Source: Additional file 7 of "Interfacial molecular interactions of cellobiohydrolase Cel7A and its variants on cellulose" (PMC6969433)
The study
The authors use single-molecule total internal reflection fluorescence (TIRF) microscopy to measure how long the cellulose-degrading enzyme Cel7A of the fungus Trichoderma reesei stays on cellulose, comparing wild type, the catalytically deficient mutant E212Q, and versions of each cut down to the catalytic domain.

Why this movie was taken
It is one of two movies of full-length E212Q, which keeps its linker and cellulose-binding module. There are no cells. Acid-treated algal cellulose fibrils (Cladophora aegagropila) lie on hydrophobic, BSA-treated glass in oxygen-scavenging buffer. Bright spots are Cy5-labelled enzyme within about 100 nm of the glass; the cellulose itself carries no Cy5. A spot can vanish because the enzyme leaves or because Cy5 bleaches (decay lifetimes about 195 and 1100 s). Single greyscale panel, 66 × 66 µm, 1 frame per second, playback 20 fps. The file has 2500 frames but only about 500 look distinct, so real time per file frame is unsure.

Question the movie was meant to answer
Where on the surface does the enzyme appear, how long do individual spots stay, and do they move?

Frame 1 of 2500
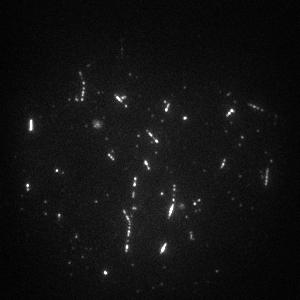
Cel7A works at the surface of solid cellulose. In the wild type, the cellulose-binding module holds the enzyme to the fibril through a flexible linker, while the catalytic domain threads a chain end, typically the reducing end, into its tunnel and cuts off cellobiose as it advances. E212Q lacks the catalytic nucleophile, so it should still bind and thread a chain but be almost unable to cut it. Without hydrolysis, processive travel is not expected. The movie therefore probes how long binding alone lasts, and whether enzymes shift without catalysis.

At the first frame many enzymes are already bound. Cy5 spots line up in straight or gently bent rows up to about 9 µm long, and because the cellulose carries no Cy5, these rows reveal the fibrils through their bound enzyme. Some fibrils hold separate beads, others nearly continuous, bright rods, where several enzymes probably sit closer together than the optics can resolve, perhaps on bundled fibrils. Scattered single spots could be enzymes on short fragments or stuck nonspecifically to the treated glass. Two diffuse patches may be labelled material slightly above the focal plane. Fewer spots near the edges may partly reflect weaker illumination. One frame cannot show residence time or movement.

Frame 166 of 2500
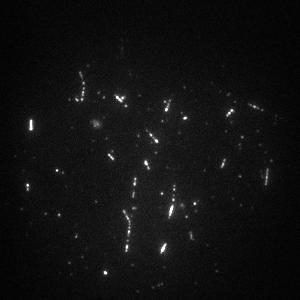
Most E212Q molecules stay bound through this interval, while a minority turn over. The bead patterns along the long fibrils remain recognisable, with no clear travel along them. That fits an enzyme that cannot cut its chain, but it is weak evidence: even wild-type Cel7A sits still in about 90% of binding events, and its runs average only 39 nm (PMC8390518), far below the spot width here.

Losses are scattered. On the short central fibril, a bright stretch beside the brightest spot thins early to a separate bead, and one member of an isolated pair near the tapered rod goes dark by mid-interval. Either the enzymes left or their Cy5 bleached. New signal also appears: a spot joins the upper end of a short fibril early on, and late in the interval a single spot lights up on dark ground between the upper-left row and the upper-central cluster. Bleaching cannot explain gains, so enzyme is probably still binding from solution, although dye blinking could mimic this.

The interval spans perhaps 33 s if frames are duplicated, at most about 165 s, so long stays remain unmeasured.

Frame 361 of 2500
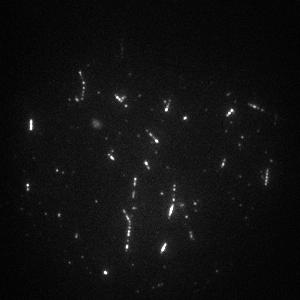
Binding without cutting still dominates: most E212Q molecules hold the same sites, and the long fibrils keep their bead order without visible travel. Occupancy changes at individual sites. At the foot of the upper-left fibril, one of two neighbouring spots loses about half its light and stays dim, and a bead higher on the same fibril does so earlier, through departure or bleaching. On the short fibril left of centre, the lower bead brightens late, before the upper one drops abruptly. Bleaching cannot explain that gain, and its lead over the loss argues against one enzyme hopping between the two; another enzyme probably bound there, although a dye recovering from a dark state remains possible.

The isolated spot left of the tapered rod fades to about a third of its earlier light and recovers at the same place. The far-left single spot also dims and recovers fully, then drops to about half at the very end. Cy5 blinking, or small changes in dye height or orientation, explains the recoveries more simply than repeated rebinding at one site. Brief gains and losses alone are therefore weak evidence for exchange.

The interval adds about 39 s if frames are duplicated, at most 195 s.

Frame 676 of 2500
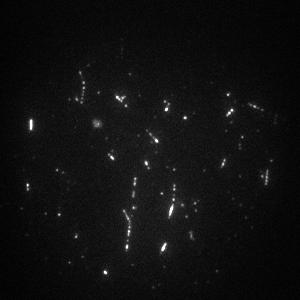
E212Q continues to combine long stays with sparse local exchange. The long bead rows keep their order and spacing, so this interval still gives no sign of directional travel. Beads that persisted throughout set a minimum apparent stay of about 135 s since the start if frames are duplicated (at most 675 s), although unseen replacement at a favoured site cannot be excluded.

New signal supports continued binding. The faint site above the short rod at upper right brightens in two steps, before and after mid-interval, to about twice its starting level, most simply because another enzyme landed there, although Cy5 recovery is possible. A spot that only flickers faintly around mid-interval becomes clearly lit late, about 3.6 µm beyond the bead row above the tapered rod and in line with it, perhaps on cellulose that was invisible while unoccupied.

Losses remain scattered. The bead beside the bright spot on the short central fibril loses about a third of its light late, and an isolated lower-left spot goes dark early. Neither loss distinguishes departure from bleaching. A faint spot right of the tapered rod goes dark, then is lit again at the same place by the end, as blinking or rebinding would produce.

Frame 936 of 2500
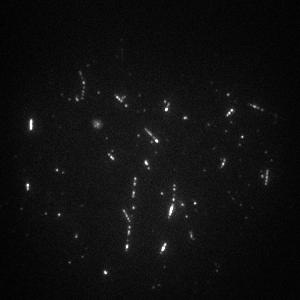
E212Q is still adding to cellulose while losing molecules elsewhere, and the clearest gain is on the short central fibril. By mid-interval its dim beads beside the brightest spot become a stronger line, which later reaches about 0.5 µm farther from that spot. Several new enzymes probably filled gaps and the free end. The bright spot stays fixed, so the fibril itself did not shift, although a short slide of one unresolved molecule remains possible.

Other sites empty: a gap opens near mid-interval at the bend of the long lower fibril and deepens late, while beads on either side hold their places. The site above the upper-right short rod, which brightened last interval, loses about a third of its light in the second half without going dark. One of its molecules may have left, but bleaching or dye dimming could do the same.

The interval adds about 52 s if frames are duplicated, at most 260 s. Total time is then at least about 187 s, close to the shorter Cy5 decay lifetime, so bleaching increasingly limits apparent stays.

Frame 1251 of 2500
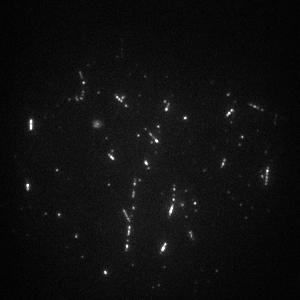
E212Q continues to swap occupancy site by site, with no visible procession. The extension gained on the short central fibril is partly lost early: its outer stretch thins and a gap opens, leaving a faint bead at the far end. That bead and the bright spot keep their places, so independent loss of molecules between them, by release or bleaching, fits better than one enzyme sliding back.

New enzyme probably binds elsewhere. A single spot appears early between the left-of-centre fibril and the long lower row and persists, an apparent stay of at least 52 s even if frames are duplicated. Another appears late above the central fibril's bright spot. Both lie off visible rows, so nonspecific attachment to glass is possible.

The long row's top bead fades late, then a spot appears about 1 µm to its side; separate loss and binding is simpler than a hop, though unproven. The isolated spot left of the central fibril repeatedly dims and recovers in place, suggesting Cy5 blinking. Total time is now at least about 250 s.

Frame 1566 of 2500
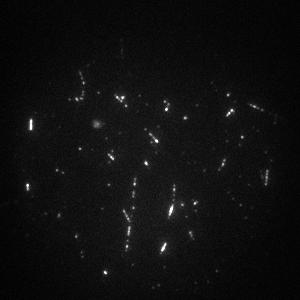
E212Q keeps exchanging at individual sites while the fibrils hold their bead order, so there is still no visible procession. Near the short central fibril, the newcomer above its bright spot dims and recovers once, then late falls to about a third of its light but stays faintly lit. That site was dark before the newcomer came, so it is not yet vacated: one of several dyes may have bleached, or an attached dye dimmed. The blinking spot to its left goes dark early, flashes, lights strongly again and is dark at the end. The bead below the nearby bright spot nearly vanishes by mid-interval, and the bead next to the tapered rod dims and stays weak. The isolated spot left of the tapered rod also fades to near darkness by mid-interval. Release or bleaching could explain each loss.

Other sites gain enzyme. A spot appears below the diffuse patch, off any visible row, and persists; a side bead in the upper-central cluster brightens late. These probably are new binding, though the first could be on glass.

The spot beside the long row's top disappears early without a visible track, so a brief separate visit remains simpler than a hop. Total time is now at least about 313 s, beyond the shorter Cy5 lifetime, making bleaching a strong candidate for losses of long-lived spots.

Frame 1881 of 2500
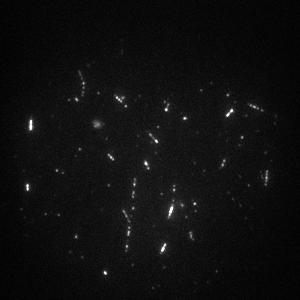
E212Q still exchanges without visible procession, but net thinning now exposes individual binding sites. Just below the bend of the long lower fibril, a nearly continuous stretch separates into distinct beads from mid-interval. The left-of-centre fibril also resolves into beads and loses its side bead at the end. Fewer fluorescent enzymes per length, through release or bleaching, explains this better than molecules spreading apart, since neighbouring beads hold their places. The short central fibril loses its faint far-end bead early.

Some sites refill. Below the bright spot under the central fibril, the bead lost last interval returns early and persists for at least about 42 s; rebinding at a favoured site or Cy5 recovery could explain it. The blinking spot left of the central fibril also briefly recovers in place, so its earlier disappearance was probably not a departure. The isolated spot left of the tapered rod, nearly dark since the last interval, relights late at its old position and then weakens again, so blinking or rebinding at that site is likelier than a new landing place. Total time is at least about 376 s.

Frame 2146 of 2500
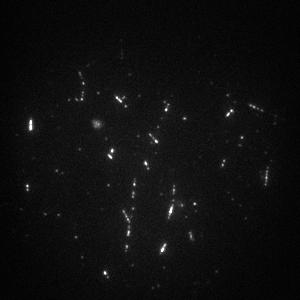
E212Q is again losing and gaining fluorescence at fixed sites, still without visible procession. Beside the upper end of the left-of-centre fibril, a bright spot appears early and lasts at least about 44 s even if frames are duplicated. It lies within about 0.2 µm of the side bead lost last interval, but brightens in steps until it clearly exceeds that bead's earlier light. Recovery of the old dye alone would not give that excess, so more than one enzyme, or an enzyme with more dye, probably bound at or near a favoured site. The fibril's upper part then brightens, which suggests added enzyme, while its lower end later fades.

Thinning resolves more structure: the lower far-left rod splits into two beads before mid-interval, and the upper-right short rod dims mainly between its two lobes, through release or bleaching. The upper-central cluster gains signal late, and a faint neighbour joins the bottom spot, probably through new binding.

At the foot of the upper-left fibril, two spots about 1 µm apart brighten at different times. This could mimic hopping, but both are sometimes visible together, so independent blinking or exchange fits better. Total time is at least about 429 s.

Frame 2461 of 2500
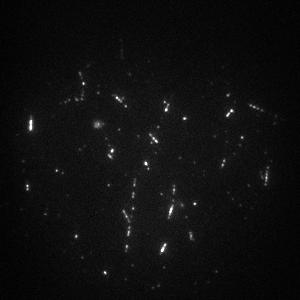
E212Q ends this interval as it began, with most molecules staying at fixed sites, local exchange and no visible procession. On the short central fibril, a bead lights up late between its faint end and the bright spot and remains. The flanking signals hold their places, so a new enzyme probably filled the gap, although Cy5 recovery is possible. At about the same time an isolated lower-left spot more than doubles in place and stays bright, another probable arrival.

At the foot of the upper-left fibril, two faint spots flicker outward from the side row at the very end, the farther about 2 µm away. The nearer is lit for only 1–2 s if frames are duplicated, and the farther had already flickered late in the interval. Very short visits could do this, but so could blinking; they do not show lasting occupancy of a new stretch.

The spot left of the tapered rod brightens early, then fluctuates in place. The bead right of the rod also recovers for a while before fading again.

The long row's top bead and the left-of-centre fibril's lower bead weaken late. With at least about 492 s elapsed, intensity alone cannot separate release from bleaching.

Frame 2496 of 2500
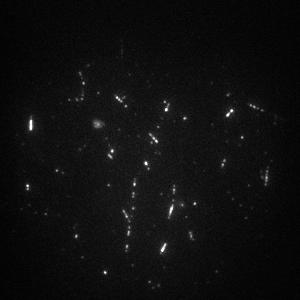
E212Q holds its sites to the end, and this short interval (about 7 s if frames are duplicated, at most 35 s) mainly shows dyes fluctuating on enzymes that probably stay bound. The long row's top bead brightens early, fades, then is bright again at the end, always in place; its late weakening in the last note was therefore reversible and probably Cy5 blinking, not loss. The spot left of the tapered rod also dims and returns without shifting.

At the foot of the upper-left fibril, the nearer of the two faint outer spots is already gone one distinct frame later, while the outermost keeps flickering near the detection limit and the inner spots remain. Blinking or visits of a second or so would both look like this. Near the bottom, a spot appears in the second half beside a faint pair and persists, probably new binding, perhaps on glass.

Overall, E212Q arrives at scattered sites, many beads last minutes, and none shows resolvable travel. That is consistent with processive motion needing catalysis but does not test it, because wild-type runs average only about 39 nm (PMC8390518) and would be unresolved here.

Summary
Cel7A normally binds solid cellulose, threads a chain into its catalytic tunnel and advances as it cuts off cellobiose. E212Q keeps the binding module and tunnel but is almost unable to cut. At frame 1, enzymes already decorate straight or bent fibrils as beads and dense rods. Most of this pattern survives to frame 2496, about 500 s later if frames are duplicated (at most about 2500 s): of about 100 sites lit at the start, about three quarters are lit at the end.

Sites gain and lose signal independently. The short central fibril brightens and extends by frame 936 (about 187 s), partly empties by 1251 (about 250 s), and gains a bead late before 2461 (about 492 s). The long lower rows lose about 40% of their light over the movie and thin into separate beads, clearest by 1881–2146 (about 376–429 s), through release or bleaching. Gains elsewhere probably mean continued binding, while several sites dim and recover in place, probably by Cy5 blinking. Neighbouring beads hold their positions throughout, consistent with, though not proof of, travel requiring catalysis.

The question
The movie answers this partly. Where: enzyme lies mostly in rows marking fibrils, and gains occur in gaps, at ends and beside fibrils (frames 936, 2146, 2461). Isolated spots may be on short fragments or glass. How long: two populations show. Spots that light up on dark ground and go dark again mostly last a few seconds to about 25 s if frames are duplicated, such as those beside the long row's top (about 5 s from frame 1251) and above and right of the tapered rod's row (about 17 s from frame 1956). Many other sites stay lit from frame 1 to 2496, about 500 s or more. Uncertain timing, bleaching, blinking and unseen replacement prevent true residence times. Movement: no spot shows resolvable travel. Isolated beads that last the whole movie end about 0.02 µm (at most about 0.1 µm) from where they began. Wild-type runs average only 39 nm, and about 90% of wild-type molecules do not move (PMC8390518); most beads in this study's full-length wild-type movie look equally fixed at this resolution. Stillness alone therefore does not separate the mutant from the wild type.

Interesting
Some sites relight in the same place. Beside the left-of-centre fibril, the side bead is lost by 1881, and by 2146 a much brighter spot stands within about 0.2 µm of it. Old dye recovering would not give that excess, so favoured binding sites, perhaps exposed chain ends or defects, are plausible. Confidence is low to moderate. Two-colour enzyme would separate replacement from dye recovery.

The dense far-left rod seems to keep its light while long rows thin, but its core is clipped at full display brightness, which can hide losses, and the tapered rod loses about 40%, like the rows. Better retention on bundles is therefore unproven. Photobleaching step counts on unclipped data, with atomic force microscopy of the same fibrils, could test it.

At the foot of the upper-left fibril, two faint spots flicker up to about 2 µm beyond the side row around frame 2461, the nearer for only 1–2 s if frames are duplicated. They may mark a branch that enzyme touches only briefly, or be blinking dye. Confidence is low; labelling the cellulose in a second colour would show whether fibril lies there.

